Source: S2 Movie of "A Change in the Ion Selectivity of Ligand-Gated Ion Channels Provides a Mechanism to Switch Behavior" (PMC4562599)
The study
The authors work on LGC-55, a tyramine-gated chloride channel of the nematode Caenorhabditis elegans, found in neck muscles, head motor neurons and a pair of locomotion interneurons. They changed its pore so that it passes cations instead of chloride, put it back under its own promoter, and test how the worms behave.

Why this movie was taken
It is part of the exogenous tyramine assay. One worm carrying the LGC-55 cation-II transgene in an lgc-55 null background is filmed on an agar plate containing 30 mM tyramine; the assays used young adults at about 22 °C. A companion movie shows a wild-type worm under the same treatment. Single panel, greyscale transmitted light, no fluorescent marker. Recording began immediately after the worm was placed on the plate, at 15 frames per second, and is sped up five times; many frames in the file are repeats. No clock or scale bar is visible in the frames supplied, and no label marks head or tail.

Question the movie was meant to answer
How do the worm's locomotion and the posture of its head and neck change, if at all, over time on tyramine?

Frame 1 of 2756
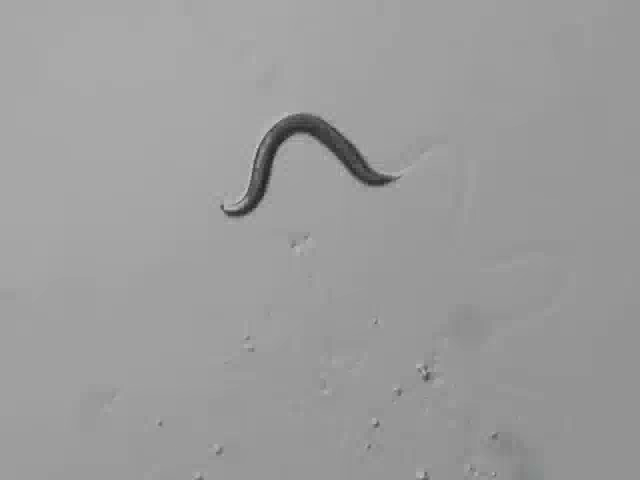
A young adult C. elegans crawls by alternating contraction of its dorsal and ventral body-wall muscles, driven by excitatory cholinergic and inhibitory GABAergic motor neurons. AVB interneurons promote forward movement, while head motor neurons and neck muscles swing the head from side to side. In wild-type escape behaviour, tyramine from the RIM neurons opens LGC-55; chloride entry quiets AVB, favouring reversal, and relaxes the neck, suppressing head swings. In this worm the only LGC-55 passes cations, so tyramine should now excite those same cells. I would predict a contracted neck and a push toward forward movement, although other tyramine receptors, such as SER-2, remain and could still slow the body.

At the start of recording the worm still holds a normal crawling posture: one broad central bend, with smaller opposite bends toward each end, implying that its dorsal and ventral muscles are still contracting in alternation along the body. The blunter end with the paler front region, probably the pharynx, is likely the head, and the fine taper the tail. A faint track leading off the tail fits recent forward crawling. The neck curves gently and looks neither shortened nor tightly coiled, so no tyramine effect is evident yet, but a single frame cannot show movement.

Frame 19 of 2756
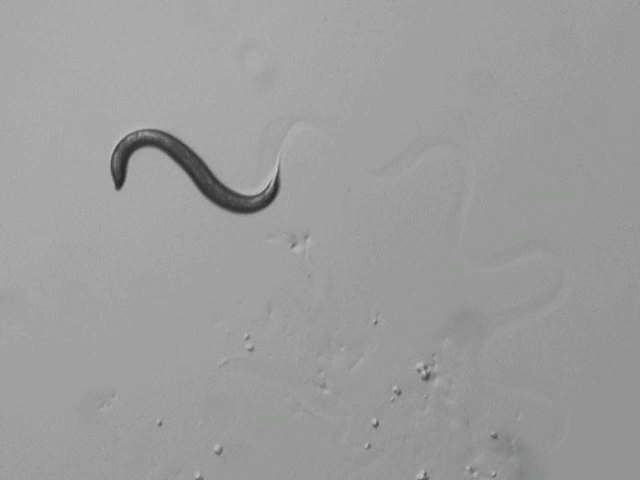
The worm is crawling forward, with its head motor circuit starting bends that pass back along the body. The bend at the neck in the first frame now sits near the tail, almost fixed on the agar as the body slides through it, while the neck has swung to the opposite side and started a new bend. This confirms the earlier head and tail assignment: the tail follows and leaves a fresh sinuous groove.

In C. elegans, AVB supports B-type motor neurons, and stretch feedback helps carry each bend rearward. That circuit and the opposing body-wall muscles are evidently still working here. The neck has bent both ways, so it is neither relaxed nor locked in contraction. Its latest hook is deep but could be an ordinary head swing. Tyramine probably has not yet crossed the cuticle in effective amounts; forward crawling alone cannot show whether AVB is being excited through the altered channel.

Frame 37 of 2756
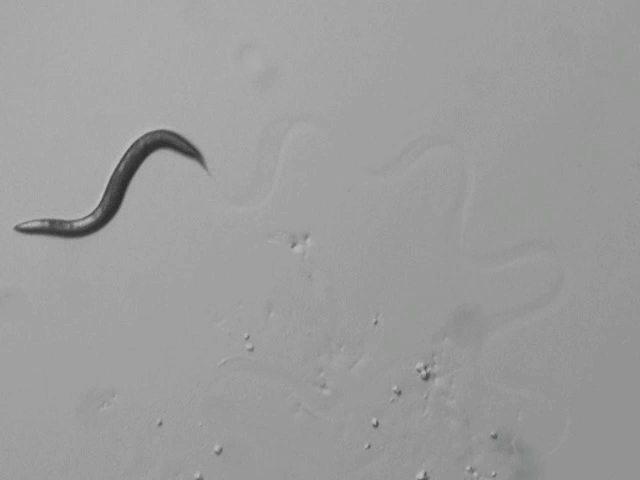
The worm keeps crawling forward, and its neck muscles still relax and contract on alternate sides. The deep neck hook of the previous frame did not persist: the head straightened out of it, then curved gently the other way, so the hook was an ordinary head swing rather than the start of a sustained contraction. The pale front end, probably including the pharynx, is now extended and slender, with no sign of shortening.

The bend that began as the hook now lies in the rear half of the body, having stayed almost in place on the agar while the worm slid through it. Body-wall muscles are therefore relaying each bend rearward and converting it into thrust with little slip. No pause or reversal interrupts the run. Probably too little tyramine has reached the neck cells and AVB to change their output visibly, though mild AVB excitation would be hard to distinguish from normal forward crawling.

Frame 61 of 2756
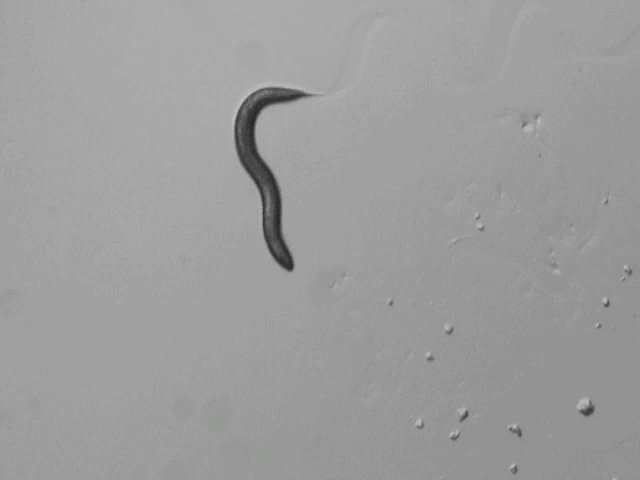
The worm is still running forward but has made a sharp turn. Head motor neurons and neck muscles drove one deep bend, and the body passed through it, so the bend now lies toward the tail and the worm heads off roughly at right angles to its earlier course. No reversal preceded the turn, and the tail keeps following the body's own groove.

The neck has again released from its hook, and the front half now carries only two shallow opposite curves. The neck muscles can therefore still alternate, with no locked contraction, but this opposite swing is less than half as deep as the one during the straight run. The worm kept its full pace through the bend and advanced less only at the very end of the interval. That brief slowing might mean that tyramine is beginning to act, perhaps through SER-2, or simply be an ordinary hesitation after a turn. The head looks darker and blunter, but the pale front noted earlier probably depends on its angle to the light, so I would not call this neck shortening yet.

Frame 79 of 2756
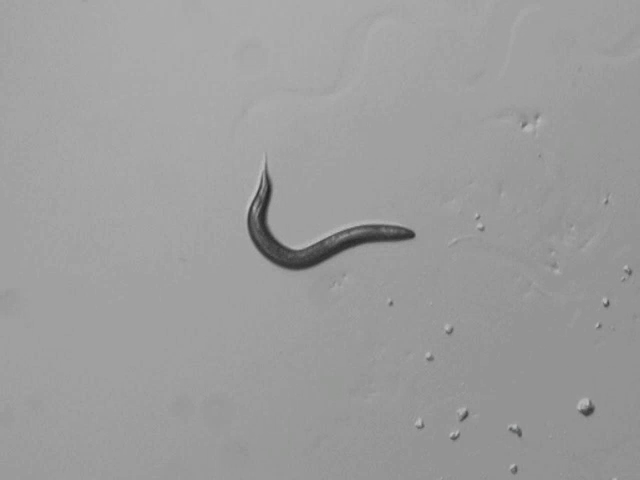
The worm keeps running forward and turns again, with no reversal visible. Its neck muscles pulled the head into another deep bend toward the same side as the last turn, and the body slid through it while the bend stayed nearly in place on the agar. The two turns together have almost reversed its course. This may be ordinary steering: one side's neck and anterior body-wall muscles contract more strongly on some swings, and the body-wall motor circuit relays that asymmetry backward.

The head has since straightened and begun a shallow opposite curve, so the neck muscles still release and alternate. The front end is again slender and paler, supporting viewing angle rather than neck shortening as the reason it looked dark and blunt before. The tail has advanced roughly half a body length along the groove, so the possible slowing noted earlier did not become a stop. Neither AVB-driven locomotion nor the neck yet shows a clear tyramine effect.

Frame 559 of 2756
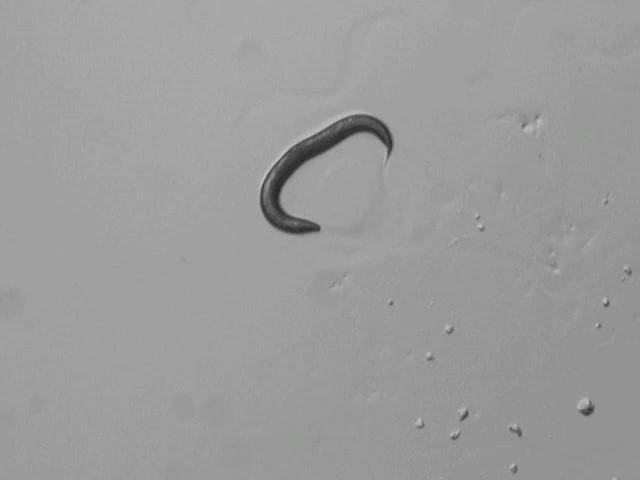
The worm is now crawling forward in tight circles, its motor system strongly biased to one side, and has completed about five laps. During the first straight run the neck swung almost equally far to both sides. By about frame 120 the outward half of the swing had nearly gone: the neck muscles now pull the head repeatedly toward the inside of the circle, and the front straightens or curves only weakly outward before bending inward again. The body relays each bend tailward and follows the head, with no reversal, so its wave-propagating circuit remains effective. Since the circling continues the turns seen before, ordinary steering, as I suggested then, is now a weaker explanation.

The bending rhythm is unchanged, but the worm advances about a third less per frame than at the start, and forward motion falters briefly twice (about frames 326–336 and 416–426) before resuming. Body-wall output may thus be slightly reduced, probably through SER-2 or simply because the bends are deeper. Tyramine may be exciting neck muscles and head motor neurons unequally through the altered LGC-55, while AVB excitation sustains forward drive. The nearly symmetric first swings make a strong pre-existing bias less likely, but do not exclude one. The neck still changes curvature, with no clear lasting shortening, so it is not locked in contraction.

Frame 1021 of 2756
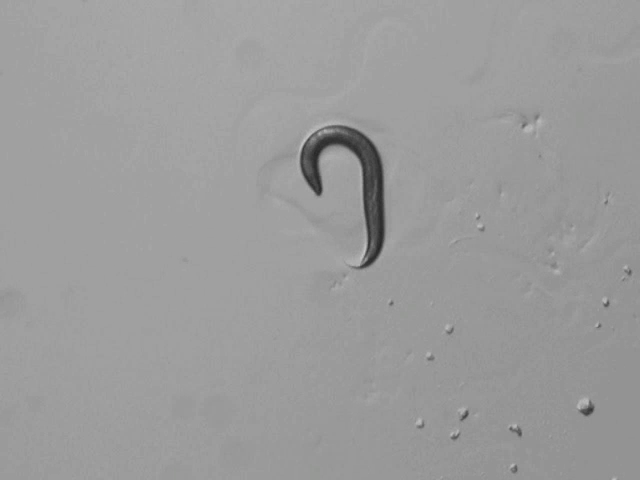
The worm is still circling forward on the same patch, toward the same side, so its turning bias has outlasted many laps. Such persistence suggests a steady dorsal-ventral imbalance in the head motor circuit, which ordinary steering would not easily sustain. In this lap the neck muscles make three deep inward bends, with only weak opposite curves between them. The body-wall circuit passes each bend to the tail, so the groove left in the agar is roughly triangular.

The neck straightens and hooks again, with no lasting shortening. Its rhythm is therefore neither stopped, as wild-type LGC-55 signalling would do, nor frozen by constant contraction. What has changed is its centre: the front third of the body now swings between nearly straight and a deep inward bend, hardly crossing to the outer side, and the inward bends are slightly deeper than in the first laps. The lap shows no reversal or obvious stall, so any inhibition through other tyramine receptors is not yet overriding locomotion. Excitation of AVB and head motor neurons through the cation channel could explain this, but limited tyramine uptake and a pre-existing turning bias remain possible.

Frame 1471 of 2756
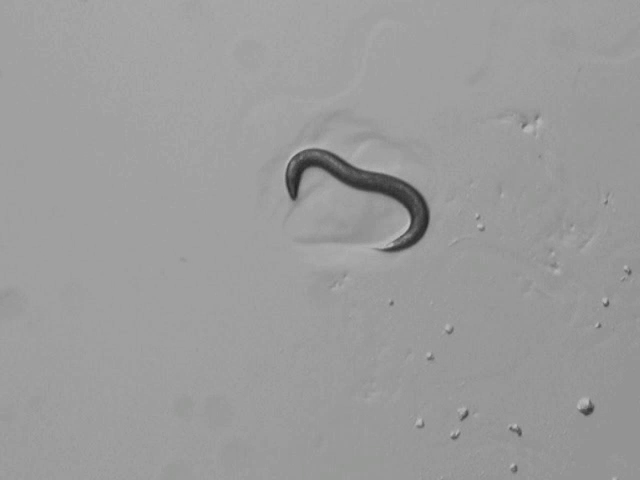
The worm's forward motor programme and one-sided steering both persist past the middle of the recording. Through the latest lap the body advances steadily with no reversal or stall. The neck muscles make about three deep inward bends, separated by weak opposite curves, and the motor circuit relays each bend to the tail. The inward bends are somewhat deeper than in earlier laps. Overlapping grooves show repeated laps on nearly the same patch.

The neck still straightens between hooks, with no clear shortening. The head turns from dark to pale as it changes heading within one lap, which confirms that its tone depends on the light rather than contraction.

In other work, 30 mM tyramine immobilises wild-type worms within about five minutes; worms merely lacking LGC-55 keep moving their heads, but their bodies are still inhibited, largely through SER-2 (PMC3614513). Continued whole-body crawling here is therefore more than missing chloride inhibition would predict, and fits AVB being actively excited through the cation channel against the SER-2 brake. Little tyramine entry could also spare movement, and a pre-existing turning bias remains possible.

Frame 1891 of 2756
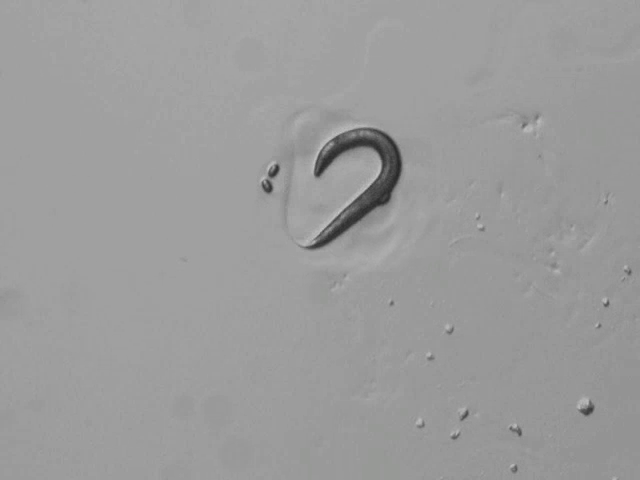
The egg-laying circuit has been active since the previous frame: three oval eggs now lie on the agar, and none was there before. The first appears against the middle of the body at about frame 1741, and two more at the same place on the body by frame 1776, so the vulval muscles opened the vulva at least twice in quick succession and this adult is gravid. Both times the eggs emerge on the inner, concave flank. The vulva is ventral, so the worm is circling toward its ventral side, and the deep neck bends are contractions of ventral muscle. The body then leaves the eggs behind; the first is nudged a little as the worm passes, while the pair has stayed put.

In other work, tyramine inhibits egg laying, partly through LGC-55 on the HSN motor neurons, and lgc-55 mutants resist this (PMC5142809). Losing the chloride current could therefore be enough to allow laying here. If HSN carries the altered channel, tyramine might even excite it, but an ordinary egg-laying bout is equally possible.

Locomotion is otherwise unchanged. The worm circles forward toward the same side, with about three deep inward neck bends per lap and weak opposite swings. The neck still straightens, without lasting shortening, and no stall or reversal shows in the latest lap. Longer exposure has not brought visible immobilisation.

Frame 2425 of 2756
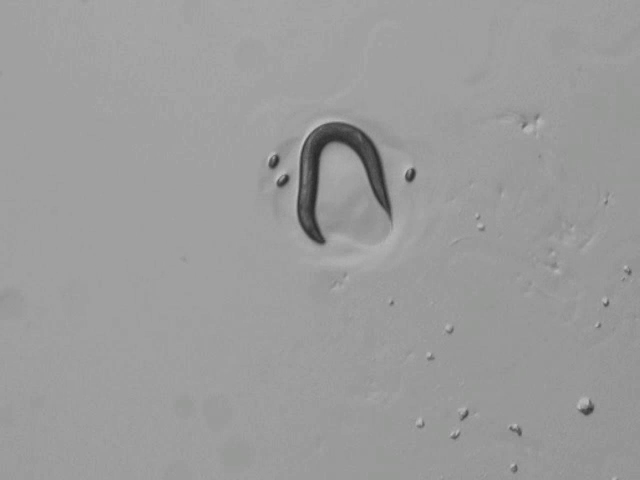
The worm's forward motor programme still runs late in the recording, with the same steering bias toward its ventral side. Through the latest lap the neck muscles make three deep inward bends, as deep as before. Between them the neck straightens or curves weakly outward, and each bend travels to the tail without reversal or stall. The neck is again slender when extended, so neither sustained relaxation nor contracture has developed. Toward the end of this interval the worm advances slightly less per frame, so a mild brake may be developing.

Tyramine has therefore produced no visible paralysis despite longer exposure. Lost chloride inhibition can explain a head that keeps moving, but worms lacking LGC-55 still lose body movement on tyramine (PMC3614513). Cation excitation of AVB is thus the better explanation for the continued crawling, though this worm alone does not prove it.

The ventral bias has another possible source: SER-2 lowers GABA release onto ventral body-wall muscle, and worms without the VD neurons crawl in ventral circles (PMC3614513). A turning bias unrelated to tyramine also remains possible.

Still only three eggs are visible, which argues against continuous egg laying and fits one brief bout. Their positions have shifted since the previous frame, probably pushed by the worm's passing body.

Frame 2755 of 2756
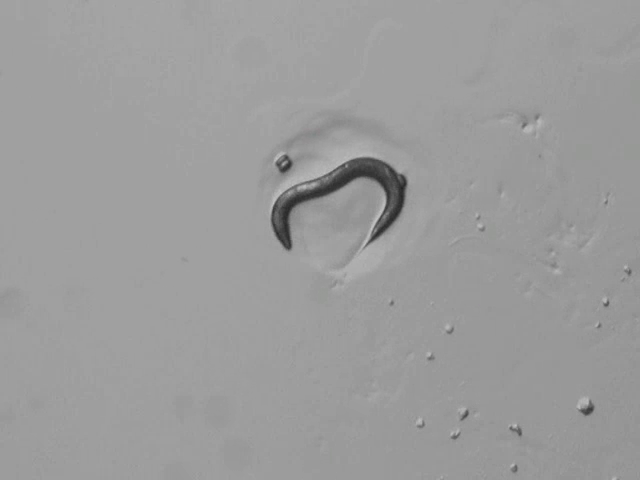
The worm ends the recording with its forward motor programme and one-sided steering intact. In this last lap the neck muscles again make three deep inward bends. Between them the head straightens or swings weakly outward, and the motor circuit carries each bend to the tail with no visible reversal or stall. The worm is moving a little more slowly, however: the last laps take about 85–90 frames instead of the 75 or so typical before, so fatigue or a partial tyramine brake, perhaps through SER-2, may be setting in.

Neck muscles are still releasing as well as contracting, so strong contracture, one part of my opening prediction, has not appeared. At matching headings the distance from the nose to the end of the paler, probably pharyngeal, region is much the same as at the start, so the neck has not visibly shortened either.

Persistent forward crawling fits the other part, AVB excitation through cation-passing LGC-55. Loss of chloride inhibition alone is a poorer explanation, because lgc-55 mutants keep their head movements on tyramine but lose body movement (PMC3614513). An lgc-55 null on tyramine and this strain without it would test both this and the cause of the circling.

The egg count remains three, so no further laying is evident. Two eggs now lie pressed together where the flank brushes past, which supports the passing body having pushed them.

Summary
C. elegans crawls as its motor circuit passes alternating dorsal and ventral contractions from neck to tail. Wild-type LGC-55 quiets AVB and relaxes the neck, whereas the cation-passing version should excite both. This worm begins with a nearly straight forward run and neck swings almost equal on the two sides (frames 1–37), makes two sharp turns to the same side (61–79), and from about frame 120 circles forward on one small patch, completing some 34 laps. As circling sets in, the outward half of the neck swing nearly disappears, and the inward bends deepen over the first half of the movie. Advance per frame drops by about a third from the opening run, falters briefly twice (about 326–336 and 416–426), then stays steady until roughly frame 2250. It then declines modestly, with the last laps taking 85–90 frames instead of about 75. Three eggs are laid between about frames 1741 and 1776, from the inner flank. At frame 2755 the neck still bends and the worm still advances. Tyramine therefore produces neither visible paralysis nor locked neck contraction. The real time per frame is uncertain.

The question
The movie answers this in large part. For locomotion, forward crawling persists from frame 19 to 2755, with no reversal and no immobilisation, only modest slowing. In the companion movie the wild-type worm does not circle and is essentially motionless by about frame 740 of 872. For the head and neck, swings change from two-sided to almost wholly inward, toward the ventral side, but the neck keeps straightening and the nose-to-pharynx-end length shows no visible change. Worms lacking LGC-55 keep head movements on tyramine but their bodies are still inhibited (PMC3614513), so continued crawling favours active cation excitation over mere loss of chloride inhibition. The movie alone cannot prove this, nor that tyramine caused the circling, because one worm is shown without a pre-exposure record; lgc-55 null and no-tyramine controls are needed.

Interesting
First, the steering bias persists for over thirty laps although the opening swings were nearly symmetric. Its onset during exposure suggests, but does not show, a tyramine effect. Film several worms before and during exposure, with and without tyramine.

Second, the eggs emerge at mid-body on the concave flank at both laying moments (1741, 1776). The vulva is ventral, so the deep bends are ventral; confidence in this is high. Ventral neck muscles or their motor neurons may be excited more strongly through the cation channel. Alternatively, SER-2 may lower GABA release onto ventral muscle; worms lacking VD neurons also circle ventrally, though much more widely (PMC3614513). Test the transgene in a ser-2 mutant, and image calcium in dorsal and ventral neck muscles.

Third, laying occurs despite tyramine, which inhibits it partly through LGC-55 on HSN; lgc-55 mutants resist that inhibition (PMC5142809). Loss of the chloride current may suffice, cation-passing LGC-55 in HSN might promote laying, or this may be an ordinary bout. Count eggs across genotypes and tyramine doses, and image HSN calcium.

